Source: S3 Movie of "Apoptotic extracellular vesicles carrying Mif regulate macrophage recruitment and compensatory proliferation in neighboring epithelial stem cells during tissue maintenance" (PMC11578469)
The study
The authors kill a subset of basal epithelial stem cells in the two-layered tail fin epidermis of living zebrafish larvae, and test how the dying cells and the vesicles derived from them communicate with neighbouring stem cells and with macrophages.

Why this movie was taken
It is part of the description of macrophage behaviour in this ablation system. A mosaic subset of basal stem cells expresses nitroreductase fused to mCherry (magenta); this enzyme turns the drug metronidazole (MTZ) into a toxic product that induces apoptosis in the cells carrying it. Macrophages express EGFP (mpeg1:EGFP, green). Left: larva given DMSO only (control). Right: larva given MTZ for 4 h. Larvae were treated at 4 days post-fertilisation. Confocal z-stacks of the tail every 5 min for 8 h; clock in hh:mm:ss, starting at 00:00:00. The exact delay between treatment and the first frame is not stated. Scale bar 50 µm.

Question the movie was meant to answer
How do macrophages move and distribute in the tail over 8 h with and without induced death of basal stem cells?

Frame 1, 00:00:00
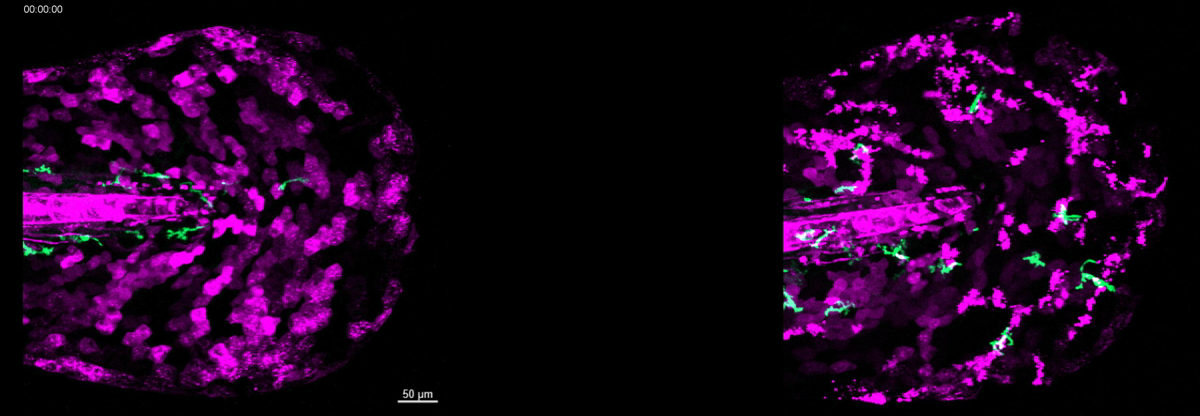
The tail fin of a zebrafish larva is a fold of skin around the tip of the notochord, covered by a two-layered epidermis: an outer periderm over basal stem cells that renew the tissue. Macrophages patrol it, sampling the tissue with motile protrusions and clearing dying cells. Here a mosaic of basal cells carries nitroreductase-mCherry, so MTZ kills only enzyme-bearing cells, leaving unlabelled neighbours to keep the sheet intact. The experiment asks whether these deaths alone, without a cut, change where macrophages go. The notochord also carries mCherry, probably off-target driver expression.

In the DMSO fin, the labelled basal cells are healthy, forming smooth-edged, cohesive patches, while nearly all macrophages lie slender beside the notochord, probably along the caudal vessels, with one farther out in the fin fold. In the MTZ fin, death is already advanced: many labelled cells have collapsed into intense, ragged clumps and fragments, as expected of apoptosis. Dimmer cells keep smooth outlines, perhaps because they hold too little enzyme. Macrophages are already spread into the fin fold, branched and often overlapping debris, suggesting contact or engulfment, though a projection cannot exclude simple stacking. In earlier work with this system, macrophages increased their surveillance of the epidermis after basal-cell death (PMC6400930), so recruitment probably began before filming; this larva's earlier distribution was not recorded.

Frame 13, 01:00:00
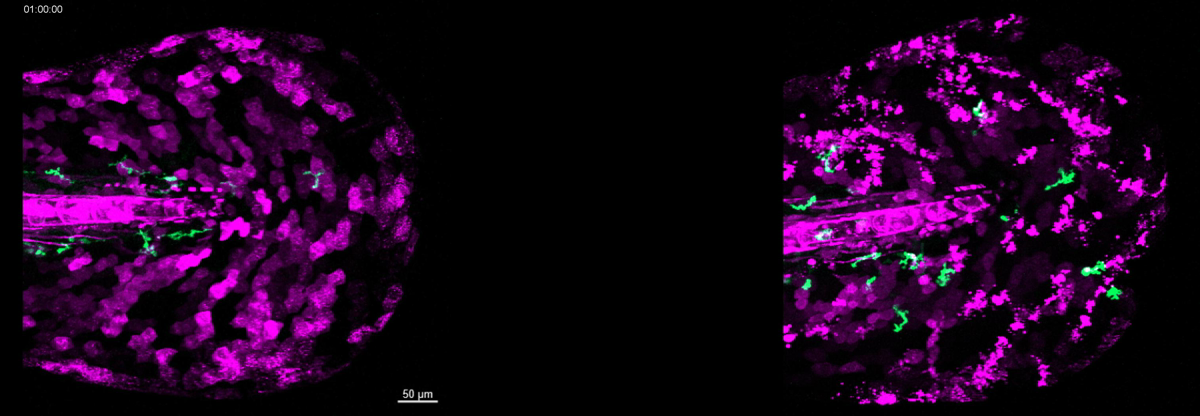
In the MTZ fin the macrophages behave as roaming scavengers, moving between dying cells rather than settling. One ventral macrophage stretches away from its debris within 10 minutes, drops inward to another clump by about 30 minutes, and apparently continues toward the notochord, covering roughly 110 µm in the hour. Another, already in the anterior ventral fold, moves about 75 µm posteriorly through it. Others linger: one below the notochord keeps contact with the same debris while extending and retracting arms. Local cues from dying cells, such as released nucleotides or lipids, probably set this mix of pausing and moving.

The ventral macrophage left without obvious mCherry inside it, so its earlier overlap was more likely contact or stacking than a large engulfed meal. Debris remains abundant, and several clumps look more fragmented, so clearance lags behind cell breakdown.

In the DMSO fin, labelled cells stay intact. Macrophages there change shape, and the lone fin-fold cell shifts only tens of micrometres: they are motile, but mostly stay near the notochord.

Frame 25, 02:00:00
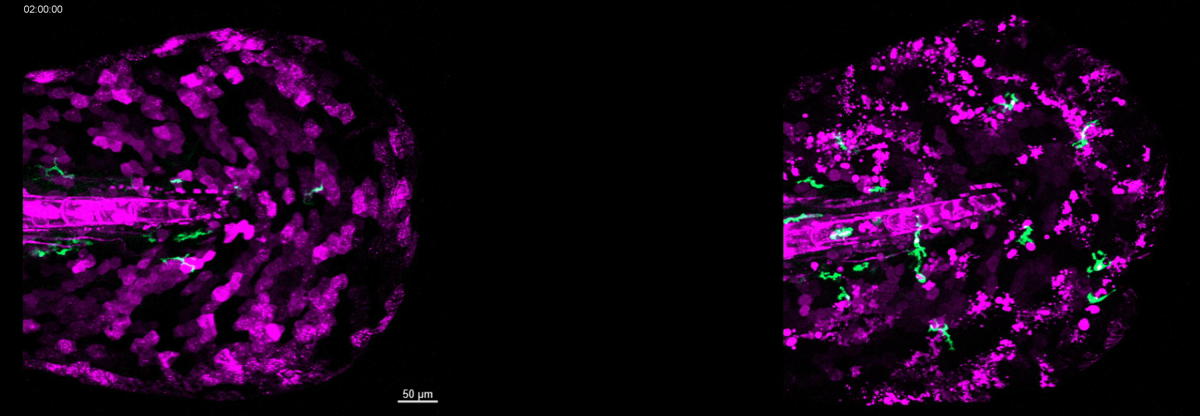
In the MTZ fin, macrophages keep working debris in bouts: they stretch out to move, then stop at the next clump. The posterior macrophage elongates and shifts roughly 60 µm onto debris near the dorsal-posterior margin, where it stays from about 01:30. A ventral-fold macrophage moves a similar distance and reaches debris by 01:50. Below the notochord, macrophages converge on one clump from 01:10, bunch up around it, then disentangle into three distinct cells by 01:55. At 02:00 these three align end to end over about 85 µm, the outermost with a ring-like tip around a small mCherry body. This is probably a phagocytic cup or a fresh phagosome, and the best sign of uptake so far, though a projection cannot confirm enclosure.

Death is still spreading: in the anterior ventral fold, a patch of dimmer basal cells that was still cohesive at 01:00 has broken into small bodies and specks by 02:00. Low enzyme may therefore delay death rather than prevent it, although many of the dimmest cells elsewhere stay smooth.

In the DMSO fin, labelled cells stay intact. One macrophage enters the near ventral fold around 02:00, so brief excursions also occur without induced death.

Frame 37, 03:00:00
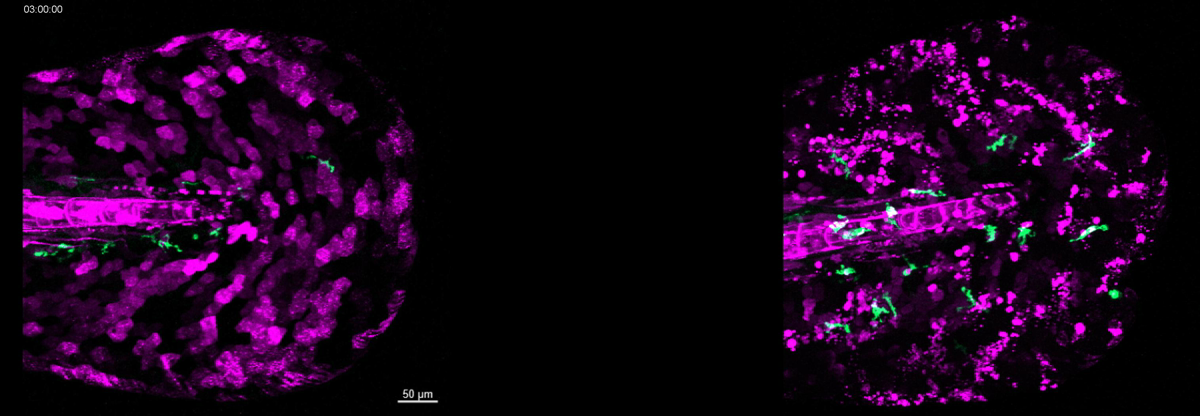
The clearest sign of uptake now comes from a macrophage below the notochord in the MTZ fin. The mCherry body at its tip stays with it for the whole hour, moving about 20 µm as the cell first stretches, then contracts around it by 02:40. Shared movement suggests held or engulfed cargo, and the contraction could be a pause to process it.

This macrophage and its two aligned neighbours separate within 5 to 10 minutes. One crosses the notochord to its dorsal edge by 02:20, meets another macrophage at debris around 02:30 to 02:45, and they part by 02:55. The other glides about 90 µm posteriorly. Neighbours thus disperse, so meetings probably reflect shared targets rather than lasting aggregation. Debris remains plentiful.

In the DMSO fin, the ventral macrophage returns beside the notochord, while the lone fin-fold cell drifts about 35 µm dorsally without any debris to work on.

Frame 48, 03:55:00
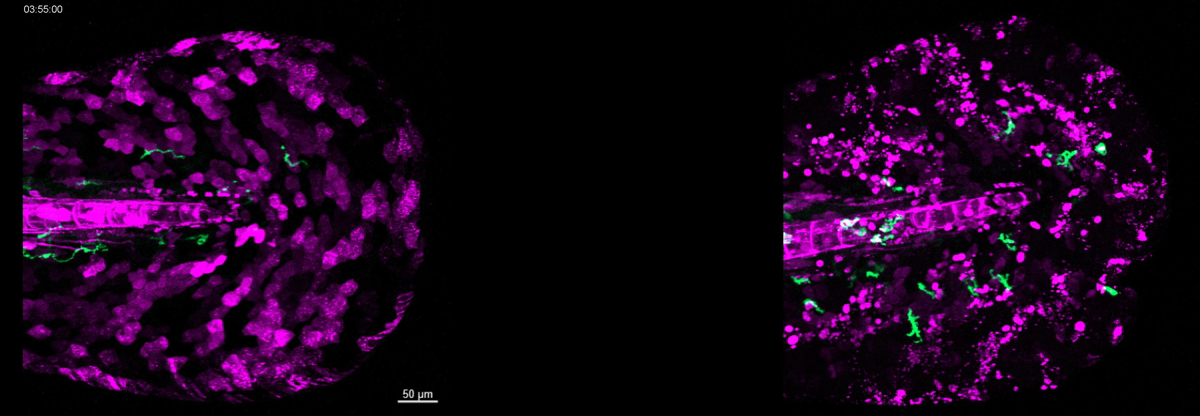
In the MTZ fin, macrophages keep searching while debris remains plentiful, and their paths include reversals rather than one steady march to a target. One posterior macrophage runs about 75 µm to the fin margin by 03:10, turns back, then heads dorsally to debris near a second macrophage by 03:45 and is compact there at 03:55. Competing cues from many dying cells could cause such switching. A rounded macrophage near the posterior-ventral margin, by contrast, barely moves apart from a brief stretch at 03:50; it may be digesting cargo or resting, though it shows no obvious mCherry.

The fin itself is also changing shape: since 00:00 the notochord tip has advanced about 75 µm toward a posterior margin that stays put, so the fold beyond it is shortening. Cell loss could let the fold contract, or the body may be sliding in its mount.

The DMSO fin shows a smaller shift, about 30 µm, with its margin partly following. Patrol there does not require induced death: a macrophage emerges beside the dorsal notochord and moves roughly 75 µm into the fold between 03:20 and 03:55, among intact cells. The fin-fold macrophage retreats about 50 µm by 03:20, then stays, reshaping its arms. What differs is mainly how many macrophages occupy the fold, not whether they can move.

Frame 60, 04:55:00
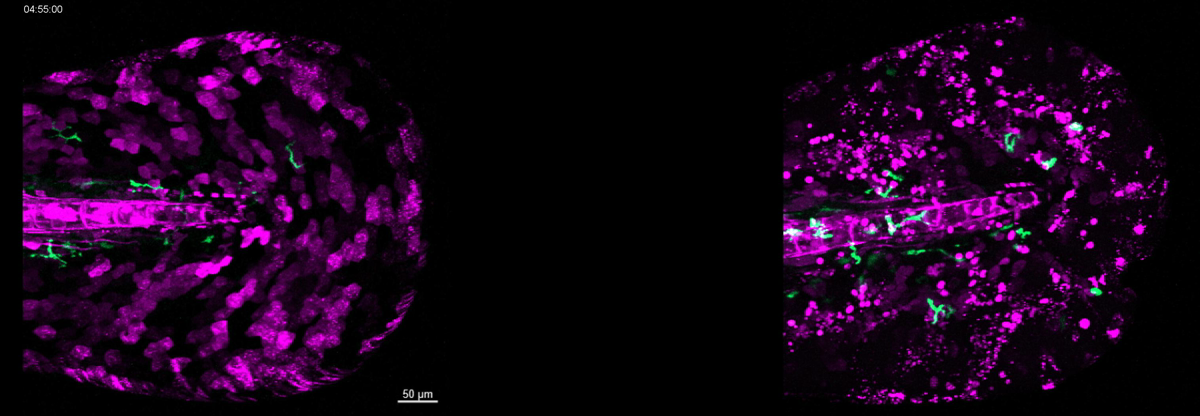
In the MTZ fin, scavenging now includes handling of debris, which some macrophages carry and others only touch. One below the notochord carries a small mCherry body from 04:05 and still has it as it climbs onto the notochord at 04:50, where it meets a second macrophage; such shared travel suggests engulfed cargo. By contrast, a branched posterior-dorsal cell contracts over mCherry by 04:15 and stays compact, but that body was already there and does not move, so this may be contact rather than uptake. A rounded neighbour shuttles among the same debris with mCherry overlapping it. A ventral-fold macrophage reaches two mCherry bodies at 04:35 to 04:45 and leaves by 04:50; both stay in place throughout, so it probed or passed over them without taking them up.

Several ventral-fold macrophages draw inward, and slender cells line the underside of the notochord from 04:25, leaving few in the mid-fold. They may be following vessels or deeper tissue planes. Debris remains in the fold, so local clearance does not explain the retreat.

In the DMSO fin, another macrophage enters the dorsal fold by 04:05, while one beside the notochord makes a short excursion and returns. Baseline patrol continues among intact stem cells.

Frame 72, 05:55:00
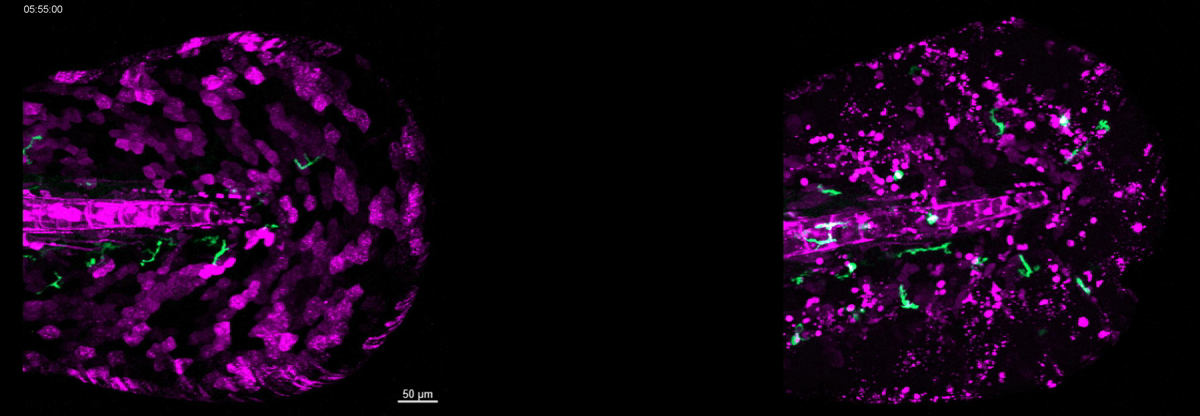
Several macrophages in the MTZ fin now shift from stretched searching to compact, cargo-holding forms. After the meeting over the notochord, one cell contracts there by 05:05, looks hooked around an mCherry body at 05:15, then stays mostly compact with overlapping signal to 05:55, though notochord mCherry weakens that reading. Another apparently leaves dorsally, reaches the debris field by 05:15 and is round over mCherry by 05:45.

Two compact posterior-dorsal neighbours separate contact from retention. The rounded one still overlaps mCherry and stays within about 15 µm, fitting engulfment and slow phagosome processing. The other slips off its mCherry body by about 05:05, leaving the body behind, and re-extends from 05:20, so compaction alone does not prove a meal.

The ventral retreat was temporary: one macrophage goes about 40 µm outward by 05:15, then turns back, while a second enters the fold carrying or overlying mCherry. Others stay slender beneath the notochord. Debris remains abundant.

In the DMSO fin, stem cells stay intact. A macrophage crosses the notochord, spanning it at 05:30 and lying beneath it at 05:35, while one roams the dorsal fold and another enters the anterior ventral fold from 05:15. The fin-fold cell mostly reshapes in place, so patrol continues without visible targets.

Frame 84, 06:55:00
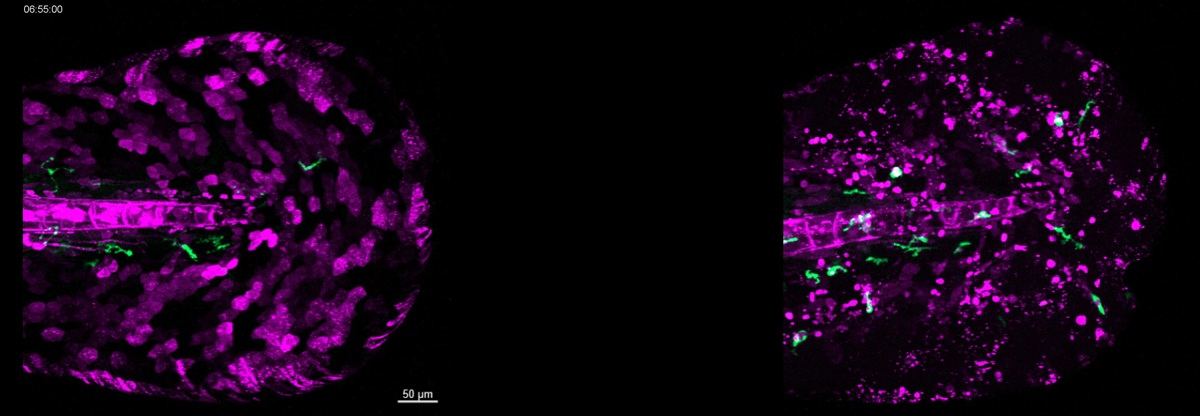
In the MTZ fin, some macrophages now carry mCherry cargo while they move. One ventral macrophage moves roughly 45 µm outward with overlapping mCherry throughout, first compact, then elongated from 06:30. A rounded dorsal macrophage makes a loop: it moves about 50 µm outward and posteriorly in two 5-minute steps from 06:15 to 06:25 and returns by 06:35, its mCherry travelling with it. Such shared movement fits engulfed cargo better than stacking, and at about 5 µm per minute a loaded macrophage is still fast.

The macrophage over the notochord stays compact as it shifts about 50 µm posteriorly by 06:25, then re-extends from 06:40. Compaction is therefore reversible and does not always mean a pause; it may reflect the bulk of the meal. The posterior-dorsal cargo-holder still barely moves. Others stay slender and branched beneath the notochord. Debris remains abundant.

In the DMSO fin, stem cells stay intact, the fin-fold macrophage holds its place, and a branched one appears beside the dorsal notochord by 06:55: low-level patrol continues.

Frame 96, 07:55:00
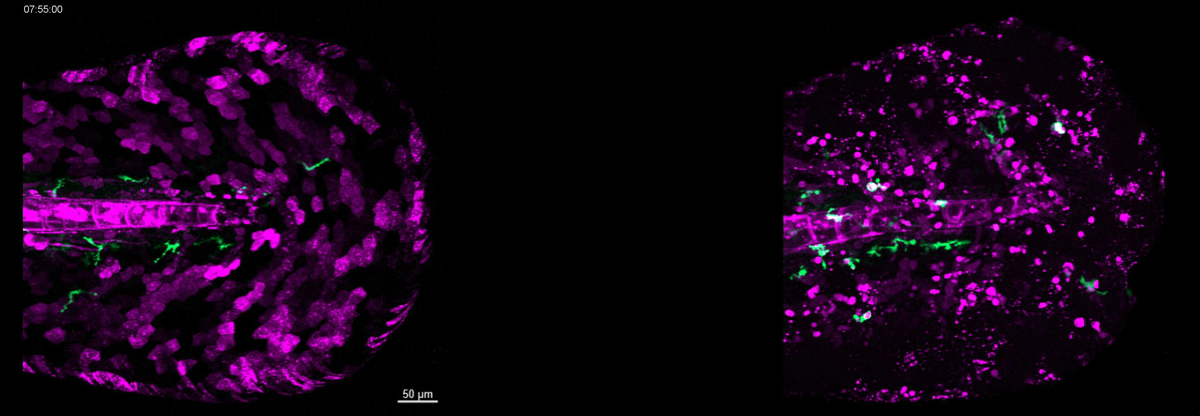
The scavenging response in the MTZ fin ends the movie still unresolved, with some macrophages loaded and others empty-handed. The strongest signs of enclosure are EGFP rims around mCherry cores. The rounded dorsal cell shows one at 07:25 to 07:45 as it shifts about 35 µm anteriorly overall with its cargo, and a ventral-fold cell shows one from 07:25, staying in place with an arm extended. These are probably phagosomes with mCherry not yet degraded; in this system macrophages took up corpses averaging 8.6 µm (PMC6400930). The posterior-dorsal holder reshapes its arms but stays put, still loaded. The notochord macrophage rounds at 07:25, re-extends, then runs about 70 µm anteriorly by 07:55, again showing that compaction is reversible.

A branched dorsal macrophage lingers among debris without obvious cargo, so proximity does not guarantee uptake. Beneath the notochord, slender cells line up over roughly 130 µm, probably several end to end along a vessel or tissue plane.

In the DMSO fin, stem cells stay intact. One macrophage enters the ventral fold from anteriorly at 07:15 and advances about 50 µm. Induced death therefore accompanies wider deployment and cargo handling, but not motility itself.

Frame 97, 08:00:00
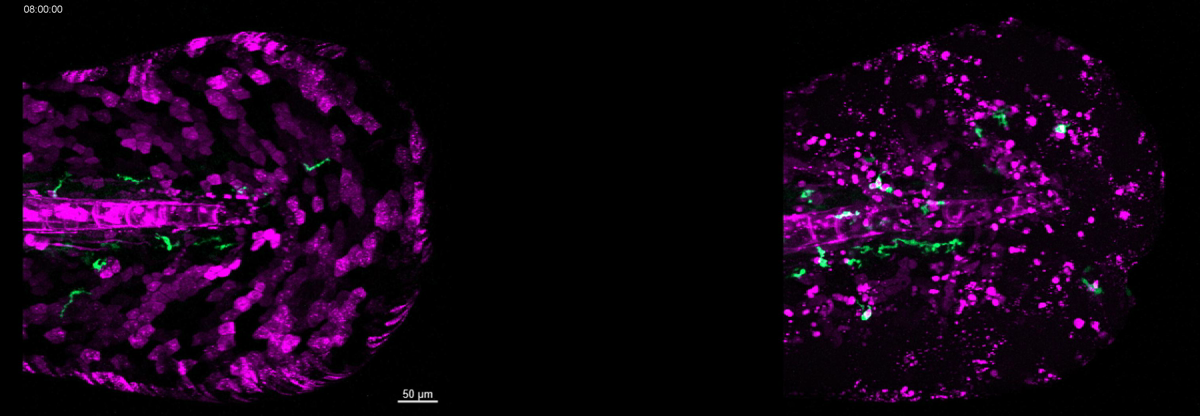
Loaded macrophages in the MTZ fin keep sampling for more while holding what they have. Within five minutes the dorsal macrophage opens from its rounded form into a stretched, armed shape, still edging an mCherry core and now touching neighbouring bodies; this is probably probing, since no second uptake is visible. The ventral-fold macrophage draws into a compact rim around its mCherry core, with one thin process left out, so its cargo is probably enclosed.

Beneath the notochord, the gap between slender cells closes into an almost continuous line of about 130 µm. Neighbours have probably extended into contact along a shared path, though overlap is possible. The branched dorsal macrophage now appears as two separate pieces, so it may have been two cells.

In the DMSO fin, macrophages reshape among intact stem cells. Over 8 h, induced death accompanies more macrophages in the fold and cargo handling, but fold occupancy is lower now than at the start while debris remains, so the withdrawal does not reflect completed clearance.

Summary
The fin's basal stem cells renew its epidermis while macrophages patrol it. In the DMSO fin, labelled stem cells stay intact for 8 h; macrophages stay mostly beside the notochord, with one long-term resident in the fold and several visitors (about 02:00, 03:30–04:40, 04:05–06:00, 05:15–05:55 and from 07:15).

In the MTZ fin, many enzyme-bearing cells are already ragged clumps at 00:00, and macrophages already occupy the fold, many over debris. Through 04:00 they alternate between stretched travel and pauses at debris, sometimes reversing. Meanwhile clumps break into rounded bodies and fine fragments, and a patch of dimmer cells breaks up between 01:00 and 02:00. From about 02:00 some macrophages keep mCherry bodies with them and travel with them, while others touch bodies and leave them in place (04:35–05:05). EGFP rims around mCherry cores at 07:25–08:00 probably mark phagosomes. Ventral-fold macrophages draw inward around 04:55, some later return outward, and others line up beneath the notochord. Debris remains abundant at 08:00, so clearance is incomplete.

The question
The movie answers this partly. Without induced death, macrophages move but remain mostly near the notochord, with one in the fold at 00:00 and about two at 08:00. With induced death, more occupy the fold and move between dying cells, but the contrast narrows. From the first to the last hour, macrophage area in the MTZ fold falls by about half (roughly 65% to 40% of all macrophage signal), while in the DMSO fin the fold share rises from about 10% to 30%. The distribution is dynamic rather than steadily outward.

Any recruitment largely preceded filming. One larva per condition, no baseline and projected stacks limit claims about speed, total numbers and engulfment; the advancing notochord and fading signal also affect the shares. Without an MTZ-treated, enzyme-negative larva, a drug effect on macrophages cannot be excluded.

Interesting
1. Corpses change form: ragged clumps at 00:00 give way to rounded bodies and fine specks by 04:55, including where no macrophage is visible. Dying basal cells in this system shed bodies of about 2.3 µm, which neighbouring stem cells engulf, while macrophages take corpses of about 8.6 µm (PMC6400930). Fragmentation may thus be largely cell-autonomous, with clearance shared by size. Shape change: confident; division of labour here: untested, since neighbours are unlabelled. Test by depleting macrophages and labelling neighbouring epithelial membranes.

2. Macrophages holding cargo can stay put, travel or re-extend, with mCherry persisting for an hour or more; compaction over a body can also end with the body left behind. Phagosome processing may limit clearance capacity without stopping migration. Moderately sure, since identity is sometimes ambiguous and mCherry resists degradation. Test with faster 3D imaging and a pH-sensitive tandem reporter.

3. The MTZ notochord tip advances roughly 110 µm by 07:00 toward a static margin, nearly halving the posterior fold; the DMSO fold shortens by only about 20–30 µm. Loss of basal cells may let the fold contract, or the body may slide in its mount. Displacement: confident; cause: speculative. Test with more larvae and an unlabelled-tissue marker.

4. Slender macrophages line up beneath the MTZ fin's notochord (06:55–08:00), while mCherry near its tip dims by about 55%, against nearly 30% farther anterior and in the DMSO notochord. They may follow vessels, or MTZ may injure enzyme-bearing notochord cells and attract them. Alignment: fairly sure; cause: speculative. Bleaching could explain the shared dimming and lost focus the rest, as the notochord's outlines also blur. Test with a vessel reporter, a notochord death marker and skin-restricted enzyme.

